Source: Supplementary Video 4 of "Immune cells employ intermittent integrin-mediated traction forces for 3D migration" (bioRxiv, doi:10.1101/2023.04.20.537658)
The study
The authors film human immune cells moving through tissue and reconstituted 3D collagen gels, and study how cell movement relates to the mechanical interaction between the cell and the surrounding matrix.

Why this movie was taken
It is an example of a single cell filmed together with the fibre network around it. The cell is a human natural killer (NK) cell, expanded ex vivo for 14 days from donor blood cells with IL-2 and feeder cells, with no drug treatment mentioned. It is stained with calcein (cyan). The 1.2 mg/ml collagen gel is shown in white by confocal reflection, without a fluorescent label. Single panel. One frame every 15 s; the printed clock runs from 00:00:00 to 00:11:00 (h:min:s), although the caption gives 15 min in total. Scale bar 20 µm. The paper does not identify the whitish object at the right or the tiny cyan spot at the lower left.

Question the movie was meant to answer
How do the cell's position and shape change over time, and do the collagen fibres around it move or stay still; if they move, when, where and in which direction relative to the cell?

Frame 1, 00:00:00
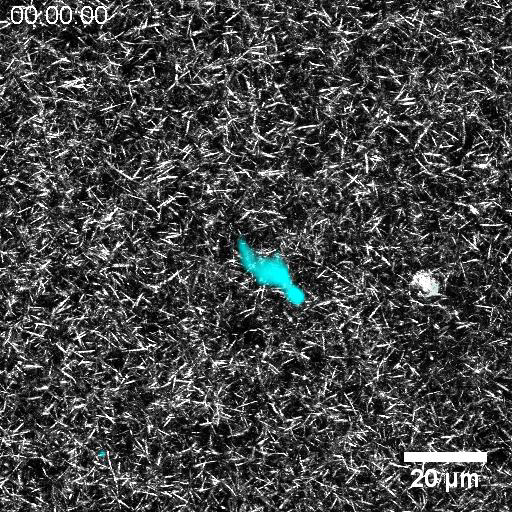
A living human NK cell sits inside a loose collagen network, already elongated and polarised rather than resting as a sphere. Its esterases have converted and trapped calcein, so the dye fills the cytoplasm and indicates an intact membrane. The cell spans about 21 µm: a slender process at one end, a body about 7 µm wide, and, beyond a narrowing, a rounded knob at the other end. The narrowing may be where the cell squeezes through a pore, but one frame cannot show this, nor which end leads.

In other work, lymphocytes in 3D gels often move amoeboidly: actin polymerisation extends the front, actomyosin contraction brings up the nucleus and rear, and grip comes from weak adhesion, friction or wedging into gaps. Fibres may then be pulled inward, pushed aside or barely disturbed, and the movie tests which occurs.

The collagen, seen by its own reflection, forms short segments in mixed directions, partly because fibres running steeply through the focal plane reflect poorly. I see no clear radial alignment or dense collar of fibres around the cell, so there is no obvious sign of sustained remodelling. Small strains would only appear as displacement, making this frame the reference, though not necessarily a force-free one.

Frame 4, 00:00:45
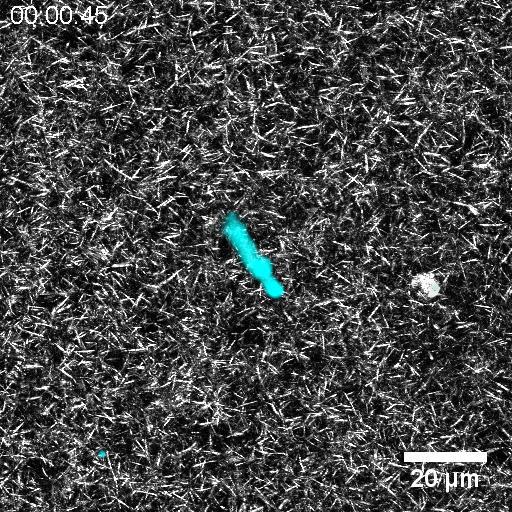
The NK cell migrates with its slender process leading: the tip advances about 6 µm and the opposite knob follows by about 5 µm, with its largest step in the last 15 s. The former process broadens as the body thins and the bend straightens, so cytoplasm has probably shifted into the front, with actin-driven extension ahead and actomyosin contraction behind, although neither protein is labelled. This keeps the cell about 22–24 µm long while moving at roughly 7–8 µm/min, a pace consistent with amoeboid movement.

The neck before the knob travels with the cell, so my earlier suggestion of squeezing at one pore is less likely; a trailing, uropod-like rear fits better.

The collagen barely responds. Fibres within about 10 µm shift inward by only about 0.1 µm, reaching 0.2–0.3 µm just behind the rear, and the effect fades by about 15 µm; a crossing pair farther ahead and to the side stays still. That is a very weak inward pull, too small to see by eye. Right beside the front the reflection pattern changes, but covering by the cell or tilting out of focus could explain this.

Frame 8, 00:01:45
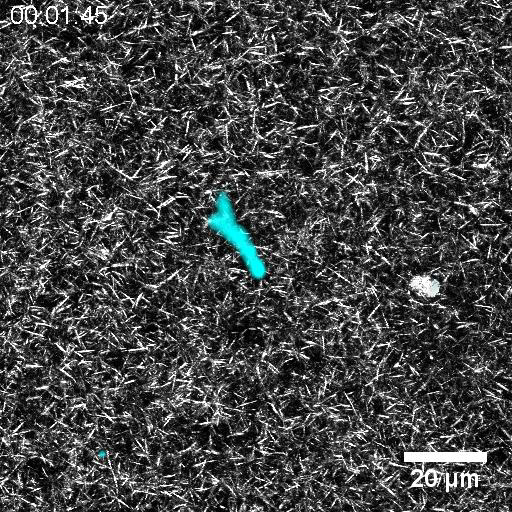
The NK cell keeps moving while its front tests two routes. By 1:00 the blunt front is splitting. One protrusion then bends the leading end sideways, but at 1:30 a faint bud appears on the other side, and by 1:45 it has become a branch nearer the original heading while the first has shortened by about 2 µm. This probably reflects competing actin-rich protrusions, one gaining as the other retracts, perhaps steered by pores; the faint tips may be thin or partly out of focus.

The rear advances about 6 µm in the minute, slowing towards the end as the front forks, so continued rear contraction, an inference, is not waiting for the front to settle. The neck smooths out, so I would now call it a transient constriction, not a fixed feature of the rear.

The fibre crossing ahead and to the side stays put throughout. Fibres alongside the passing rear are drawn about 0.2–0.5 µm forward and toward the cell, but beyond about 10 µm the inward shift is under 0.1 µm. The cell therefore tugs only on its immediate neighbours while it runs; fibres touching the branches cannot be tracked reliably.

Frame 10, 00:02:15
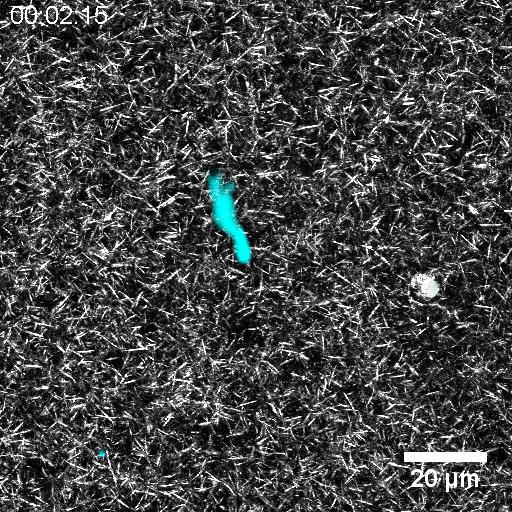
The NK cell settles the contest at its front: the branch nearest the original heading wins and becomes the leading end, while the loser is a mere shoulder by 2:00 and gone by 2:15. Its cytoplasm has probably been drawn back into the body as actin assembly there faded. The choice does not last, because by 2:15 a small, faint bud appears on the opposite flank of the new tip, so repeated probing looks like this cell's way of steering.

Tip and rear each advance about 5 µm in 30 s, keeping the cell near 23 µm long. The rear moves more in the first 15 s (about 3 µm, then 2 µm) and swings sideways toward the new front's line as the body bends, consistent with continued rear contraction.

Fibres about 5–10 µm off the flank and the more distant crossing stay put, so I see no coordinated pull or push there. Fibres touching the cell remain unresolved.

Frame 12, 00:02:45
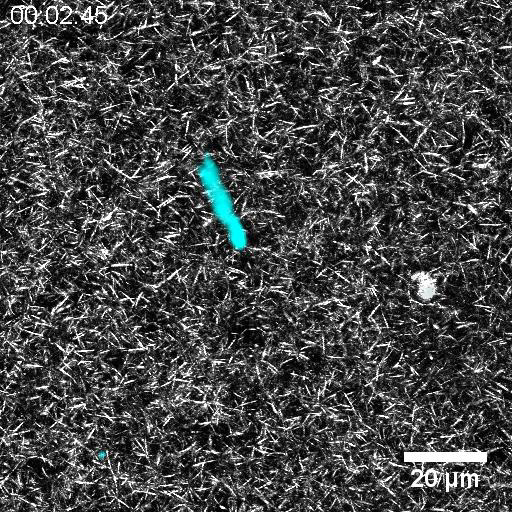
The NK cell drops its newest side probe and commits to one route. The flank bud is gone by 2:30, leaving a single slender front, and by 2:45 that front is broader and more strongly filled with calcein, with a small faint point at its tip. Cytoplasm has probably flowed into the protrusion that kept its actin support, though a shift into the focal plane could also brighten it.

The two ends take turns. The rear makes its larger step first (about 2 µm, then 1.4 µm) while the tip does the reverse (about 1.7 µm, then 2.6 µm), stretching and straightening the cell to roughly 24–25 µm. This would fit rear contraction followed by front extension, but the differences are small.

The fibre crossing off the flank remains stationary, and nearer fibres show no consistent shift. Fibre-poor gaps lie along the vacated path, but similar gaps elsewhere mean I cannot call them a channel opened by the cell.

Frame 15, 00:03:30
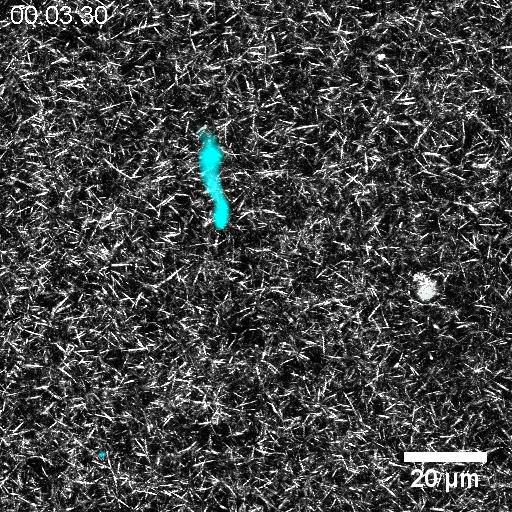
The NK cell turns slightly by redirecting its front and swinging its rear into line. The faint point noted at its tip fills and becomes the leading protrusion by 3:00, widening by 3:15. By 3:30 the front is a bulge about 5 µm wide carrying a new faint tip, consistent with repeated actin-driven extension followed by cytoplasmic inflow.

The rear advances about 2 µm per frame, then 3 µm in the last 15 s, partly sideways. The tip keeps pace, holding the length near 24 µm. Rear contraction probably contributes, though the steps do not clearly alternate, so the turn-taking I suggested earlier may not be a regular cycle.

The neck deepens again but moves several micrometres forward with the cell, arguing against one fixed pore; part of it may also lie out of focus.

A curved fibre extending from beside the rear flank stays in place as the rear passes, as does the more distant crossing. Any lasting displacement there is below what I can see; fibres overlapping the new tip remain untrackable.

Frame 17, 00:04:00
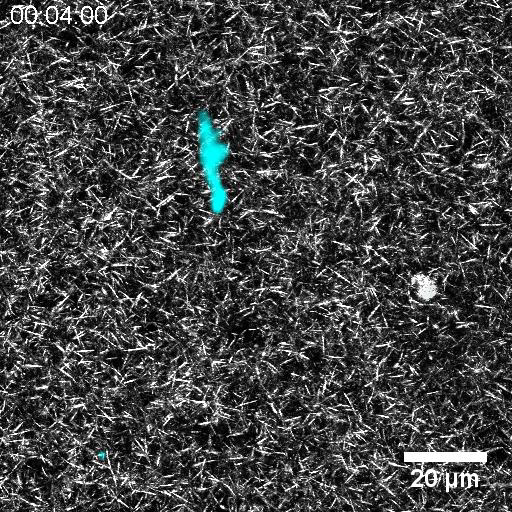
The NK cell opens a second route from its flank but keeps going along the first. By 3:45 a faint-tipped branch reaches about 2–3 µm sideways from the front bulge; by 4:00 it is a blunt, calcein-filled shoulder, while the original tip has advanced about 2 µm in each 15 s step. The branch was probably a local burst of actin assembly that lost out, partly retracting and partly being absorbed as cytoplasm moved into the wide front. A small bump ahead of it may be the next probe.

The rear advances about 2.5 µm, then only 1.3 µm, so overall length stays near 25 µm. The shoulder stays near the same place in the gel as both ends move, and the neck advances less than the rear, shortening the knob. Wedging at a tight spot could explain this and deserves reconsideration, but so could cytoplasm flowing forward.

Fibres off the rear flank and the more distant crossing hold position. About 10 µm ahead of the tip, fibres have crept about 0.1 µm further back toward the cell, bringing their shift since the start to about 0.4 µm. This is small, but it points to a weak pull by the front rather than a push.

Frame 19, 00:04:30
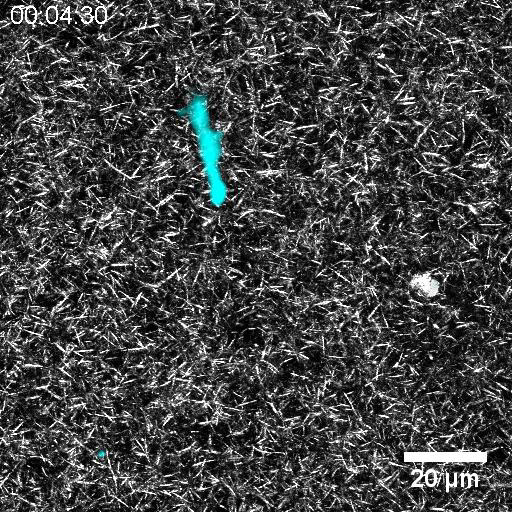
The NK cell begins to pull on the collagen while its rear is held back. The tip gains about 2 µm per frame but the rear only about 1 µm, stretching the cell from about 25 to 27–28 µm, its longest so far. Meanwhile fibres ahead of the front move back toward the cell, by about 0.5 µm near the tip and about 0.25 µm some 14 µm ahead, and fibres behind the rear are drawn forward by about 0.1 µm, locally up to 0.4 µm. Inward motion at both ends means the cell is gripping the network fore and aft and pulling the two together, probably by actomyosin contraction. Weakened contraction is therefore an unlikely reason for the slow rear; adhesion or a tight gap, perhaps at the unlabelled nucleus, fits better, and the movie cannot separate these.

The bump ahead of the old shoulder becomes the next probe: it is a short branch by 4:15 and mostly withdrawn by 4:30, as the old shoulder merges into a slimmer body. A new faint branch, about 3 µm long, then appears on the opposite flank near the tip.

Reflections also change far away at 4:30, suggesting a small focus shift, but that would not make fibres at both ends converge on the cell.

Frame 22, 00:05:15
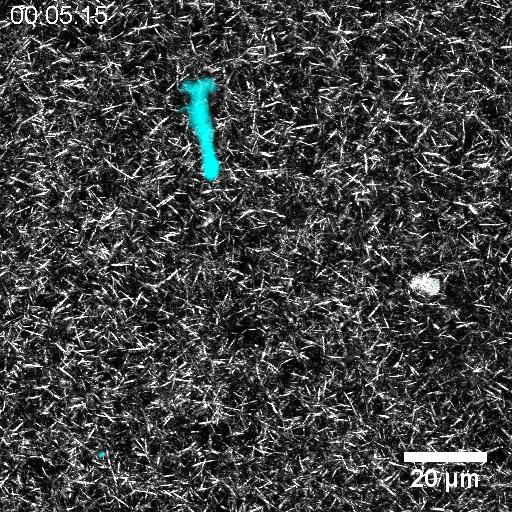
The NK cell's pull on the gel peaks and is then released as its rear breaks free. The tip leaps about 3–3.5 µm by 4:45, stretching the cell to about 29–30 µm, while fibres a few micrometres beyond the tip reach about 1.1 µm of displacement toward the cell, compared with the start. By 5:00 the rear jumps over 3 µm and the tip slows; at the same moment fibres ahead spring forward, by about 0.6 µm near the tip and 0.2–0.3 µm more widely, and fibres some 20 µm behind the rear fall back by about 0.2 µm. This recoil shows that the network was under elastic tension between the two ends of the cell. Contraction against a held rear, followed by slippage or detachment as the body or nucleus cleared a tight spot, would explain it, though neither adhesions nor nucleus are labelled.

The release is incomplete: by 5:15 fibres ahead are drawn back by about another 0.2 µm. The cell is then about 25 µm long, and its tip has widened into a T about 8 µm across, probably two actin-driven protrusions. The flank branch thickens and then shrinks to a faint remnant.

The curved fibre off the path behind stays put, so the strain lies mainly along the cell's axis.

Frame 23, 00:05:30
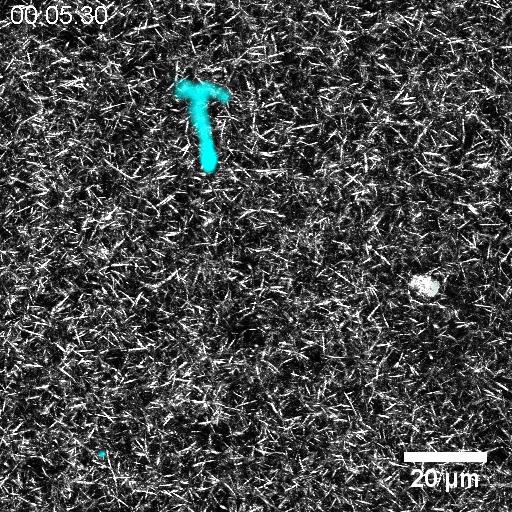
The NK cell's front stops advancing and spreads sideways, still holding the fibres ahead under tension, while its rear keeps closing in. The T widens from about 9 to 13 µm: one arm gains roughly 3 µm and angles slightly backward, and the opposite arm gains about 1 µm and thickens. Both hold more calcein than at 5:15, so cytoplasm is probably entering them behind actin-driven extension, although a shift into focus could add brightness. Neither arm is winning yet.

The rear advances about 2 µm, shortening the cell to about 22–24 µm, so rear contraction, inferred as before, continues and may be helping fill the arms. The stalled front fits an obstruction ahead, but competition between two fronts would look similar.

Fibres ahead of the T stay about 0.5–0.7 µm nearer the cell than at the start, so the pull is being held rather than increased. The old flank branch is now gone, and fibres beyond it move outward by about 0.15 µm, as expected if that branch had been pulling on them. A steep fibre beside the thicker arm and the curved fibre off the rear flank do not move in this step; fibres overlapping the arms remain unreadable.

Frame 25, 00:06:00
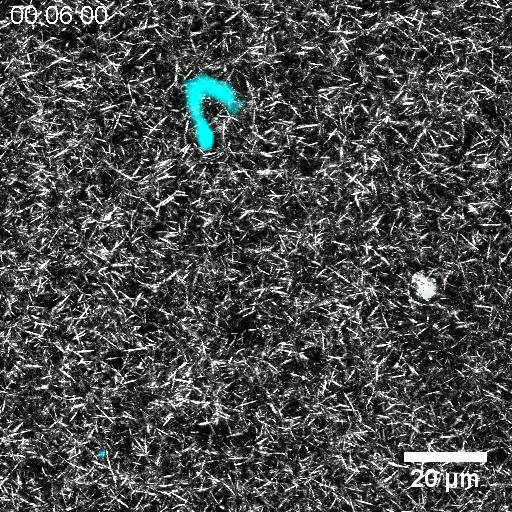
The NK cell lets go of the fibres ahead as it breaks the deadlock at its front and makes a sharp turn. The arm that had angled backward wins, its tip gaining about 1.5 µm by 5:45 and 2–3 µm more by 6:00 as it thickens. The opposite arm shrinks to a faint point at 5:45 and is gone by 6:00, so the initially thicker arm lost. Cytoplasm has probably been redirected into the arm that kept its actin support.

The rear advances about 3.4 µm and then 2 µm along the old heading, bending the cell into a hook. During that large first step, fibres ahead of the apex spring away from the cell by nearly 0.4 µm, and by 6:00 by about 0.5 µm; fibres beside and behind the rear also relax outward, by up to about 0.3 µm. As at 5:00, release of the network accompanies a jump of the rear, suggesting that tension had built up between front and rear grips. The apex bulges forward only about 1 µm, still consistent with an obstruction, though none is resolved.

The curved fibre behind the rear and the distant crossing hold position. Short arcs just behind the rear were covered earlier, and the fibre enclosed by the hook is too overlapped to track.

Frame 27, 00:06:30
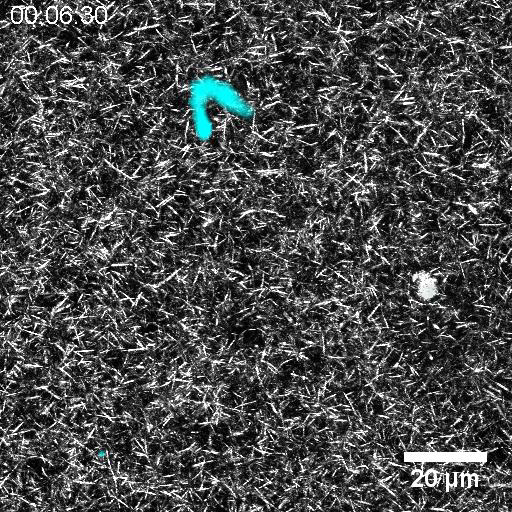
The NK cell starts a second round of pulling while it drags its body around the corner. The rear closes on the bend by about 1.6 µm, then only 0.7 µm, and the neck broadens; the bend makes no further headway along the old heading, while its outer shoulder draws in by about 1 µm. As the rear slows, fibres move back toward the cell: those beyond the apex by about 0.3 µm, and those beyond the new arm by about 0.1 µm, locally 0.3 µm. This fits renewed actomyosin contraction, inferred as before, against grips on the network, with cytoplasm shifting into the arm that now leads.

The front advances about 2–2.5 µm by 6:15 as a faint point, then nearly stops while that point becomes wider and better filled with calcein. It meets a steep fibre, already there at 6:00, which may obstruct it, but a pause between actin bursts is equally possible. That fibre moves by only about 0.1 µm, toward the bend rather than ahead of the arm, so the arm is not visibly pushing it.

The short arcs behind the rear become indistinct as it withdraws; relaxation, tilting or a focus change could explain this, so I do not count them.

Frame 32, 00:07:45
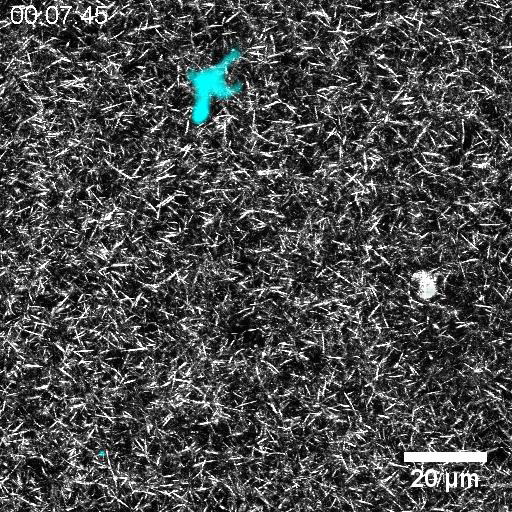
The NK cell abandons its turn, and the withdrawing arm pulls the collagen with it. By 6:45 the arm I called the winner shortens by about 3–4 µm, and fibres more than 10 µm beyond its tip follow it by up to 0.4 µm. Fibres on the other side of the bend are drawn in by about 0.2 µm, and by 7:00 even the distant crossing, nearly 30 µm from the arm's former tip, has moved about 0.2 µm toward the cell. The arm must therefore have been mechanically coupled to the network, through adhesion or entanglement, while probable actomyosin contraction retracted it.

The rear almost stops until 7:00, then steps about 2 µm by 7:15; in that same step the fibres partly spring back, by about 0.2–0.5 µm beyond the bend. The rear then slows to about 1 µm per frame and the pull partly returns.

A faint protrusion appears at the bend at 6:45, gains little by 7:00, then about 3 µm by 7:15 and roughly 1.5 µm per frame after, becoming a slender front between the old heading and the abandoned arm. The earlier obstruction cannot have closed off that whole side. The old arm lingers as a thin spur and a small opposite bud persists, so polarity is not fully settled.

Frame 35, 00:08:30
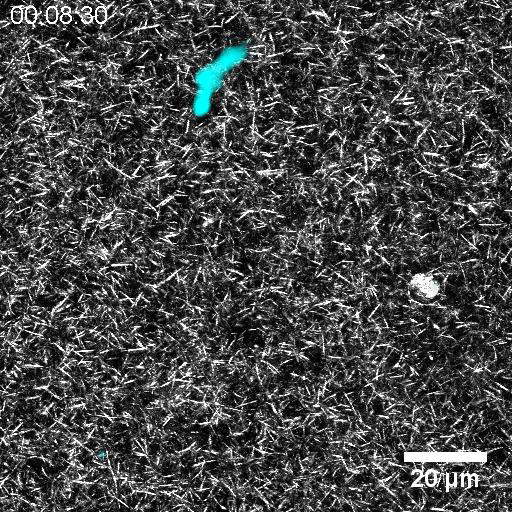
The NK cell restores a single axis by withdrawing both competing protrusions, and the collagen springs back as the abandoned arm lets go. The arm shortens and fades at 8:00, is a low shoulder by 8:15 and has merged into the flank by 8:30; the small opposite bud also disappears by 8:15. Between 8:00 and 8:15 fibres beyond the arm recoil away from the cell, mostly by 0.2–0.3 µm and locally by up to about 0.6 µm, those on the opposite side move outward by about 0.25 µm, and the distant crossing returns to within 0.1 µm of its starting place. Loss of the arm's grip is the probable cause, since the rear hardly moves in that step.

Meanwhile the leading process widens and holds more calcein, so cytoplasm has probably been redirected into it as actin support faded elsewhere. This settles the polarity I called unresolved.

The tip gains only about 3 µm in 45 s and the rear about 2 µm, each far slower than the early run, so the cell is spending this interval mainly on reorganisation. By 8:30 the bulky midbody has slimmed into a bent column about 20–21 µm long. Fibres ahead of the cell remain partly displaced, so some tension persists.

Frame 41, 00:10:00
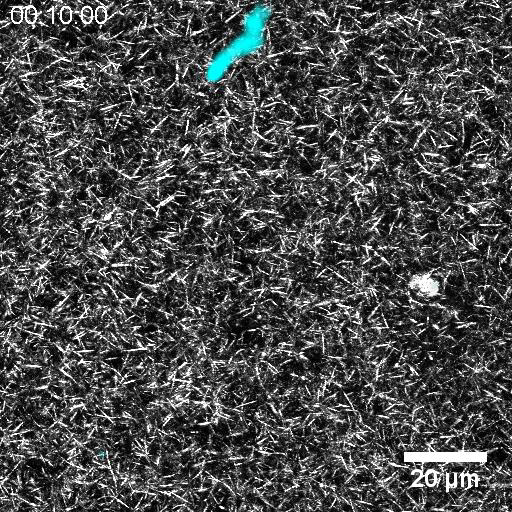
The NK cell resumes sustained migration after its reorganisation, and the gel relaxes around it. Its tip covers about 10 µm and its rear about 9 µm in 90 s, or 6–7 µm/min, close to the early run. By 9:15 the front turns: a faint, slender protrusion advances roughly 3–4 µm from the side of the old tip. The tip then slows, while the protrusion widens and holds more calcein by 10:00. Local actin assembly followed by cytoplasmic inflow is the probable cause, and this time no lasting rival arm forms.

The rear follows throughout in steps of about 1–2 µm, pausing only around 9:45, so the cell stays near 21–23 µm long and the old bend straightens. Continued actomyosin contraction, still inferred, would explain this; the slow phase was therefore temporary rather than a lasting loss of motility.

Fibres on the outer side of the old bend, which had stayed drawn in, move away from the cell by about 0.2–0.5 µm over this interval, and no new coordinated inward pull replaces them. Fast movement thus returns as the network unloads. Fibres several micrometres behind the rear hold position, and a fibre-poor gap beside the withdrawing rear around 9:00 was previously covered, so it does not establish pushing.

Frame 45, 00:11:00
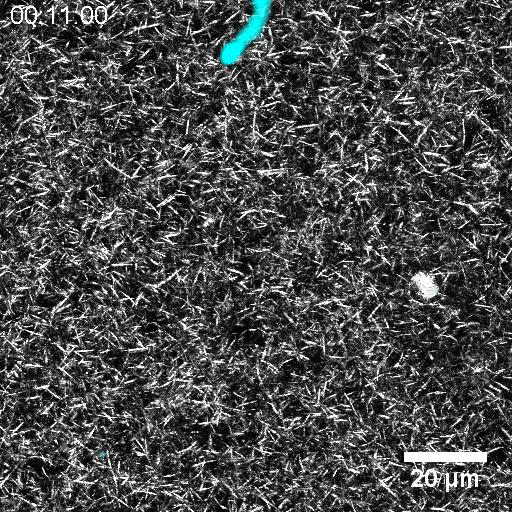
The NK cell carries its run out of the field. From 10:15 the front lies at or beyond the edge, so its tip and full length can no longer be followed. The rear advances about 5 µm in the minute, slowing from about 1.5 µm to 0.9 µm per frame. The bulky midbody passes forward, leaving a smooth, curved column about 4 µm wide behind a rounded rear knob. The part near the edge, still faint at 10:30, is well filled with calcein by 10:45. Rear contraction pushing cytoplasm ahead would explain this, though the force source remains inferred.

Fibres just behind the rear follow it by about 0.2 µm, a weak trailing tug like that of the early run; those farther back stay still. Most fibres near the earlier path now lie within about 0.1–0.3 µm of where they started, so the stronger pulls between about 4:00 and 8:15 were largely elastic and left little lasting displacement. The cell has thus alternated between running with hardly any matrix displacement and slower phases in which it gripped and pulled the network. Forces out of the image plane, and at fibres touching the cell, cannot be read.

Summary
A polarised NK cell alternates between two ways of moving through collagen. Until about 4:00 it runs at roughly 7–8 µm/min in a way that fits amoeboid movement: a thin front extends, side branches are tried and mostly withdrawn, cytoplasm fills the front, and a rounded rear follows. Nearby fibres shift inward by only about 0.1 µm, with 0.2–0.5 µm right beside the rear.

From about 4:00 the rear lags, the cell stretches from 25 to 29–30 µm, and fibres at both ends are drawn toward it. Between 4:45 and 5:00 the rear jumps and the fibres recoil. The front then stalls and spreads into a T (5:15–5:30), and the cell bends into a hook (6:00–6:30). By 6:45 the leading arm retracts, pulling fibres with it, and a new front grows from the bend. Other protrusions disappear by 8:30. Migration resumes at 6–7 µm/min as the gel relaxes, and the front leaves the field from about 10:15. The rear ends about 60 µm from its start after 11 min. Actin assembly and actomyosin contraction probably drive all this, but neither is labelled.

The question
The cell part is clear until the front leaves the field: persistent movement, branching at 1:00–2:15 and 5:15–5:30, a hook at 6:00–6:30 and repolarisation at 6:45–8:30.

The fibres do move, mainly between about 4:00 and 8:15, and toward the cell. At 4:00–4:45 fibres ahead move backward and fibres behind move forward, reaching about 1.1 µm just beyond the tip relative to the start. They recoil at 4:45–5:00, tighten again by 5:15, and release at 5:30–6:00. A second pull builds from 6:00 and peaks at 6:45–7:00, when fibres more than 10 µm beyond the retracting arm follow it and a fibre crossing nearly 30 µm away moves about 0.2 µm. It releases partly at 7:00–7:15 and further at 8:00–8:15. A curved fibre off the early path ends within 0.2 µm of its starting place, so the deformation is mostly elastic. I saw no sustained pushing. Out-of-plane motion and fibres touching the cell cannot be read, and displacement alone does not give force.

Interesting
1. Pulling coincides with being slowed. The rear nearly stops at 4:15–4:30 and 6:30–7:00 while fibres draw in, and its steps of 2–3.4 µm (by 5:00, 5:45 and 7:15) come as they spring back. The cell may add grip and contraction when its body is caught, then slip free. The timing is well supported in this one cell; the cause is not. A nuclear dye, a myosin reporter and integrin blocking, with fast 3D fibre tracking in gels of different pore size, would test it.

2. The winning branch is not fixed by early size. At 5:30 the thicker arm loses, and its rival is abandoned by 6:45. In dendritic cells, local microtubule loss triggers RhoA-driven contraction that retracts side protrusions (PMC7265309). The fibres drawn in with this arm suggest similar contraction against a grip. Imaging microtubules and myosin would test this.

3. The vacated path shows no channel I can distinguish from ordinary gaps, and most fibres return, suggesting the cell uses existing pores and strains them reversibly. Confidence is moderate, since reflection misses steep fibres. Fluorescent collagen imaged before and after passage, with and without protease inhibitors, would test this.

